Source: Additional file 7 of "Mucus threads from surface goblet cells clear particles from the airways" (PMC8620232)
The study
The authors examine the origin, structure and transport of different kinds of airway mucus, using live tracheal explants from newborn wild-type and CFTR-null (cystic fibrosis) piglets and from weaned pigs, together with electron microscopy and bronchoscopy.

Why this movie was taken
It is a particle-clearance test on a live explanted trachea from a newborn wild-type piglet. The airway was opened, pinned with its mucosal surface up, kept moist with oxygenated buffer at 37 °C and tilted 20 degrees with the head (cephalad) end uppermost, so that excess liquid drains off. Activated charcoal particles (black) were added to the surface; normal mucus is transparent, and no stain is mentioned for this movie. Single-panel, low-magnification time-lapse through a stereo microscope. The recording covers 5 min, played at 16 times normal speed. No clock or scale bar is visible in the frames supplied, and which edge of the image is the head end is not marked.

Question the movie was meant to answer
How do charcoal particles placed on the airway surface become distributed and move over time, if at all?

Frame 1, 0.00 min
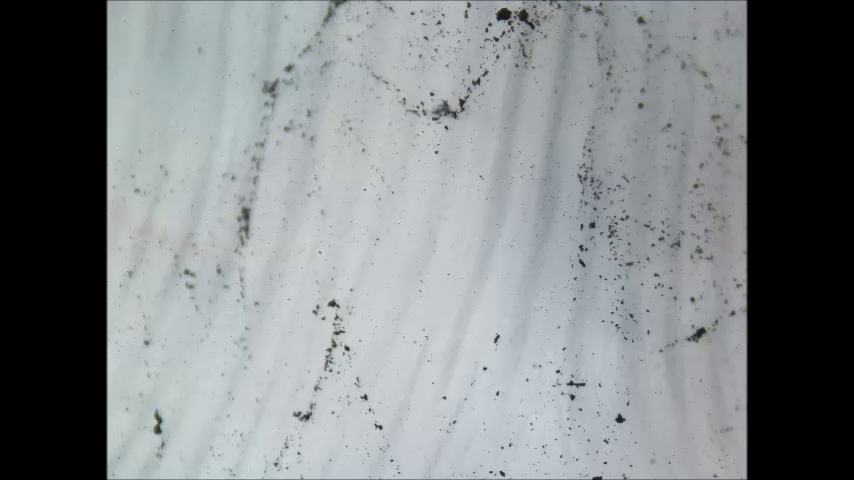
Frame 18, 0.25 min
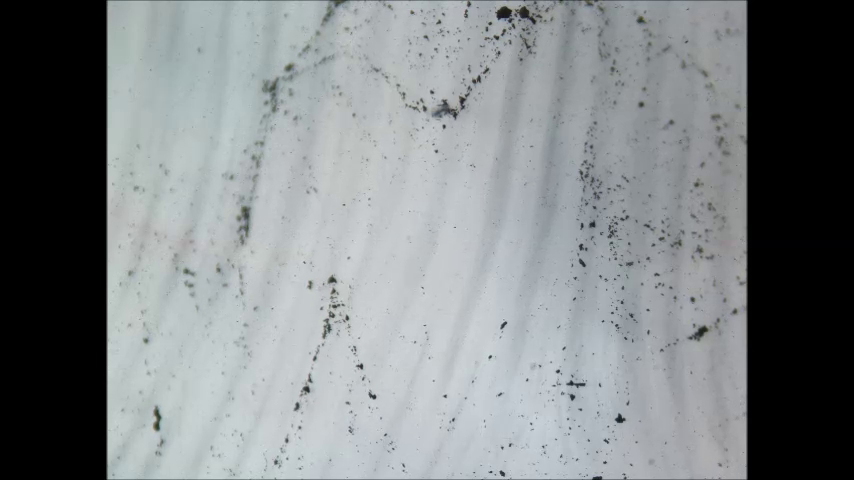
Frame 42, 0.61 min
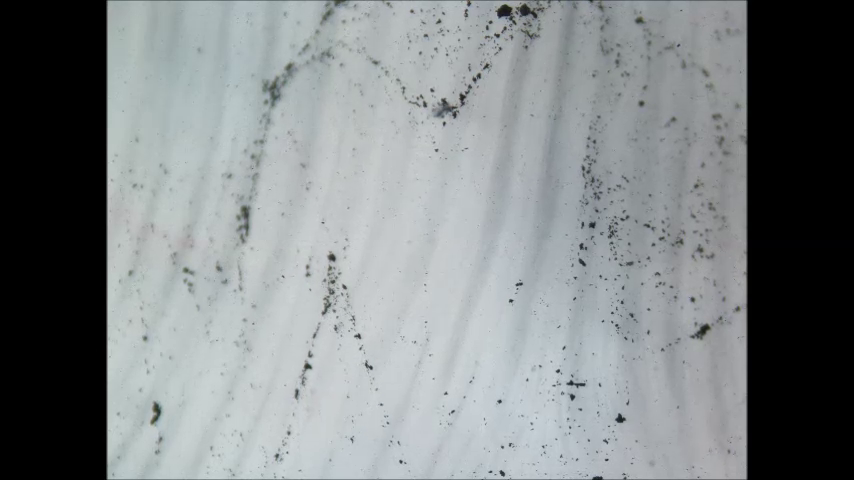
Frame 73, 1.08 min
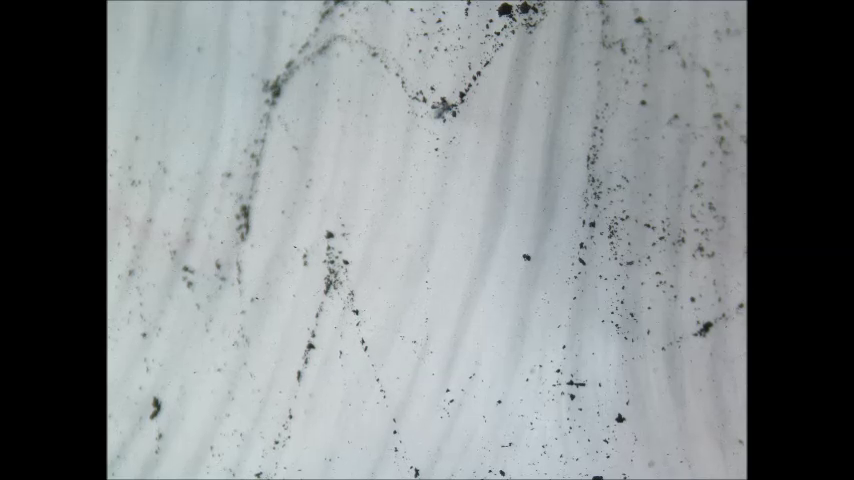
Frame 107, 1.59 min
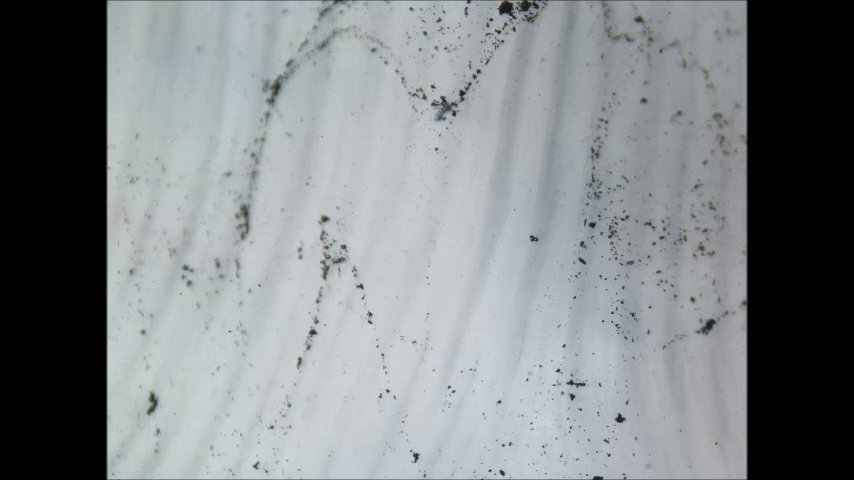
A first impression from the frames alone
Counter-streaming fine grains look sharp where neighbouring mucus-held grains look blurred, suggesting two layers at different heights. Seen in frames: isolated specks in the close-ups near the flank (for example near 1.1, 1.4 and 1.7 min) look small and crisp, while stationary flank charcoal beside them is soft and haloed. The V's clumps also soften as they approach this flank. Inference: the counter-moving grains may travel nearer the focal plane, perhaps at the top of the liquid film, with linked mucus below. If that stream is gravity drainage, the V is moving uphill and therefore cephalad, which would supply the unmarked direction. Size alone, compression, or recirculating ciliary flow are alternatives.

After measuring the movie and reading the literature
Loose grains slide downhill past mucus-bound grains
On one opened piglet windpipe tilted head-up, loose charcoal grains slid downhill over the left side and looked sharper than nearby stuck or climbing grains, a hint, not yet a proof, that they ride at a different height.

What cannot be decided comes first: height was never measured. A focus series, depth imaging, or a reversed tilt would be needed, and the file contains none.

Cilia carry mucus toward the head. In this explant the charcoal-laden V is mucus-borne material climbing a 20-degree slope; Fig. 5A marks UP at the image top. The first reader saw fine grains going the other way that looked sharper than their neighbours.

The observation holds in this one movie. Of 988 tracked movers, 124 descend, mostly over the left flank and beside the V. Defocus should spread a grain without changing its total darkness, so I compared grains matched for darkness and position: 58 of 64 descending grains were narrower than static ones. A gradient-based measure did not separate them.

The missing test was whether this contrast exceeds the one in mid-field, where everything is near focus. On the left it does. Static grains are 1.31 times wider than descending grains, against 1.13 in the centre, an excess of 1.16 [1.06-1.28]. Left climbers, mostly mucus-borne by inference, show no such gain (0.99) and are 1.26 times wider than centre movers, whereas descending grains are 1.07 times wider. This fits a curved wall leaving focus while descending grains lie nearer it.

Much counts against a stronger claim. Movers are already 13% narrower in the centre, so part of the contrast is a difference in the grains. The right flank gives 1.08 [0.97-1.21], not established. The populations overlap: 37 of 109 static grains are crisp, and 10 of 43 descending grains are not. Two bead movies repeat the counter-flow, but neither clearly repeats the sharpness contrast. Passage without capture rests on nine events, only two of them within about 2 px.

What drives the descent is untested. Gravity is the simplest cause and the paper's own word for its beads. Some grains bend or turn, but no grain makes a full U-turn, and two apparent reversals follow only 2-3 px of descent, so recirculation remains a weaker alternative.

The source already reports beads drifting down while others climb. Its predecessor reports bundles moving slower than, and separately from, surface liquid. What is left is the same behaviour in charcoal plus a sharpness difference on one flank. I score this as a modest new case of a known decoupling, in a wet, tilted preparation.

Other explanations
1. Grain kind or loose clumping: free grains are compact, static charcoal is broader and paler for equal darkness (about 30%). FOR: the 13% difference in the centre. AGAINST: the contrast grows at the left flank, and static grains are sharp in the centre. Different material stuck on the flank is not excluded.
2. Video compression or lens blur at the field edge (about 10%). AGAINST: down-movers at the same positions are narrower, and centre static grains are sharp. FOR: all movers widen 13-14% on both flanks, so some edge blur is possible.
Separate question, what drives the down-flow. Plain gravity drainage (about 55%). FOR: image top is uphill; the paper says some bead drift follows gravity; down-flow in 2 of 2 bead movies. Recirculating flow set by cilia and gravity (about 35%). FOR: 1 viewed grain rises then turns left (frames 136-335); 2 viewed grains (89-171, 3-53) turn upward, but after only 2-3 px of descent. AGAINST: the strict up-then-down test found 0 U-turns in all tracks, and no closed loop was followed.

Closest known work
Nearest: PMC8620232 (opened), the source: beads drift downhill while others climb on mucus. Left as new: the same in charcoal, and the sharpness difference on one flank.
PMC5596833 (opened): piglet explants; beads about 1 mm/min, bundles 0.3 mm/min, bundles moving separately from liquid flow and 'floating on and in the ASL'. Same decoupling; opposite directions and focus are not in the passages read.
PMC13345036 (opened, preprint): proposes that small particles can travel by liquid, threads or strands. No counter-flow or height in the passages read.
PMC3553101 and PMC11455677: abstracts only, not opened.

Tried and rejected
My earlier reading that sharpness goes with being free, whatever the direction: not supported, because centre grains cannot separate heights and the right flank is not established. Two heights on both flanks: withdrawn to the left flank. Peak gradient/depth: null. Within-track V softening: weak. Automated U-turn test: 0 found. Of 5 turning tracks viewed, one (35-122) never reverses and one (9-92) only moves inward then up. Movie 3 tracking is dense (5,124 movers), so single links may be wrong. One backward trace failed after one frame.

